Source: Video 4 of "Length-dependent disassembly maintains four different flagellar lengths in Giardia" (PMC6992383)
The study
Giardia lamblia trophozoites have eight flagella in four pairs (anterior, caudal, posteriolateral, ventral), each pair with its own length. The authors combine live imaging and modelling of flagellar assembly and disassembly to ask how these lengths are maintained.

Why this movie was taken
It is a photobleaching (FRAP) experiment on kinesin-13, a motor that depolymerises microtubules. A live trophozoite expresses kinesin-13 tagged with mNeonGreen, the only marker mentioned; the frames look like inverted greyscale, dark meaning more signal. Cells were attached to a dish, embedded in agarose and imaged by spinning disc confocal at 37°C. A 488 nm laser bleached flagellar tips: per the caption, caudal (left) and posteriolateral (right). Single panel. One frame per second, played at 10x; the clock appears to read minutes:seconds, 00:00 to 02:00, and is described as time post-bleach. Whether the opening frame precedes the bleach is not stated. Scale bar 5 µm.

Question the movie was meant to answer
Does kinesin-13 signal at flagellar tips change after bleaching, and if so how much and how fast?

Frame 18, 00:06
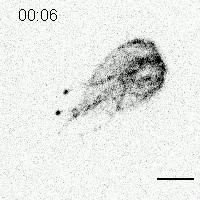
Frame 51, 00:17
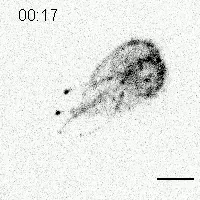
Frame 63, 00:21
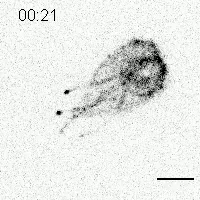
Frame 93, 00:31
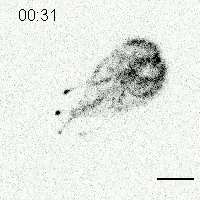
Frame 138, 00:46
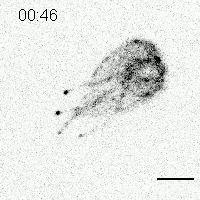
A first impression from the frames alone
The intact caudal tip fades more than the other intact tip, perhaps by exchanging motor with its bleached sister. Seen and measured in the notes: the unbleached caudal tip loses nearly a fifth of its signal while the unbleached posteriolateral tip loses only a few per cent under the same illumination. Seen: the two caudal axonemes run close together through the posterior cytoplasm. Inference: bleached motors leaving one caudal tip may enter its neighbour before mixing with the whole cell, so the loss at one tip would report local sharing. Unequal focus, saturation hiding fading at the posteriolateral tip, or partial exposure to the bleaching beam are strong alternatives.

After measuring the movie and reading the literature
One unbleached flagellum tip dims slightly more
In one Giardia cell, the untouched caudal tip dims by about 22% in two minutes while the untouched posteriolateral tip dims by about 12%, as the whole cell does; differences this large are common between unbleached spots, so the movie gives no good evidence that neighbouring flagella share motor.

When one caudal and one posteriolateral (PL) tip of this Giardia cell are bleached, the partner tips stay bright and can be followed. The first reader saw the intact caudal tip fade more than the intact PL tip and suggested that it swaps motor with its bleached sister.

In this one cell the gap is there. The intact caudal tip keeps 0.78 of its signal and the intact PL tip 0.88. PL's loss is about 12%, more than the quoted few per cent, and matches the cell (0.86-0.87). Clipping does not hide a large PL fade, and no step follows the bleach.

The gap is not unusual, however. In the same cell, 22.8% of pairs of bright unbleached patches differ as much; in the IFT81 movies, 9 of 30 same-cell pairs do, one of them two sister caudal pores. Neither is a perfect control, because neither is an unbleached kinesin-13 tip. The control that is needed, caudal tips in unbleached cells, is not in these files.

Local sharing is arithmetically possible: a bleached tip holds about 1% of cell signal, so bleached motor could dim a neighbour only if it stayed local. The caudal exit does dim (0.72), most at the base of the bleached caudal (0.65), while the bleached PL's axoneme follows the cell. Against it, the base of the intact caudal is ordinary (0.85), a straight line fits as well as or better than exchange, and much of the caudal loss relative to the cell comes in the last 20 s, after recovery has flattened. I also looked for a shared focus tilt: tip and tail brightness do not vary together, so that explanation is unsupported too, though slow drift remains open. I put ordinary spot variation at about 65% and sharing at about 12%; these are judgements, not measurements.

The paper reports only recovery of bleached tips, and none of the figures opened plots an intact tip over time. It draws a reservoir at each flagellum's base and calls it flagellum-specific, without testing it. The nearest work, in Chlamydomonas, finds that motors from a bleached flagellum mostly return to the cell body pool.

What remains is one unreplicated gap between two tips, unreported as far as I searched and weak as evidence. The authors' recordings of 19 caudal tips could settle it: do intact sister caudal tips fade more than intact PL tips, and only when a caudal tip was bleached?

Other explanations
1. Local sharing between the two caudal flagella, about 12%. For: a bleached tip is about 1% of cell signal, so whole-cell dilution is too small; the tail fell to 0.72 and the base of the bleached caudal to 0.65, while the bleached PL's cytoplasmic axoneme fell only to 0.86, like the cell; the bleached caudal regained enough signal for the arithmetic to be possible (0.15 to 0.59 of prebleach, relative to the cell). Against: the base of the intact caudal, where shared bleached motor should enter, is ordinary (0.85); the tail spots were picked after seeing the map; the kinetics do not show exchange (AIC difference 0.2 for caudal/PL; caudal/cell favours a straight line by 2.5); much of caudal/cell's fall comes in the last 20 s (0.958 to 0.886), when recovery has flattened (0.592 to 0.588), the opposite of what exchange predicts.
2. Net loss of kinesin-13 at that tip unrelated to the bleach, about 12%; no measurement excludes it.
3. Uneven illumination, about 5%: the x 60-80 band fell to 0.81 against 0.86-0.88 elsewhere, but PL lies equally far left and did not follow.
4. Partial beam exposure, about 3%: needs a step, none seen.
5. Saturation masking an equal PL fade, about 3%: fit and simulation go the other way.

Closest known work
PMC5451262 (2017, passages opened) is nearest: Chlamydomonas, laser held at one flagellar tip, both basal-body pools watched. Same: bleach one flagellum, compare its partner. Differs: IFT proteins and motors, not kinesin-13; the partner pool is the normaliser; motors mostly go back to the cell body pool rather than to the base; IFT train signal (NG-IFT54) falls in both cilia over minutes of continuous bleaching.
PMC7744062 (2020, passages opened): theory with components from a shared cytoplasmic pool; cites the one-minute recovery; no sister-tip data.
PMC6992383 (source, opened).
PMC5662288 (abstract in search only): kinesin-II diffuses after the tip.
Left as new: one unreplicated gap between two unbleached kinesin-13 tips. No hit in checks reports it.

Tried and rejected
Saturation; bleach-beam step; simple left-right illumination gradient; tilt shared by tail and tip, looked for and not found; exchange kinetics, undecided to unfavourable. Corrected: my earlier null (36-37% of pairs) had taken four points on the scale bars and a bleached site as spots; the cleaned null is 9 of 30 same-cell pairs, or 10 of 21 (video 1) and 43 of 153 (video 2) pooling cells. I also withdraw the label 'artefact': no artefact was shown.

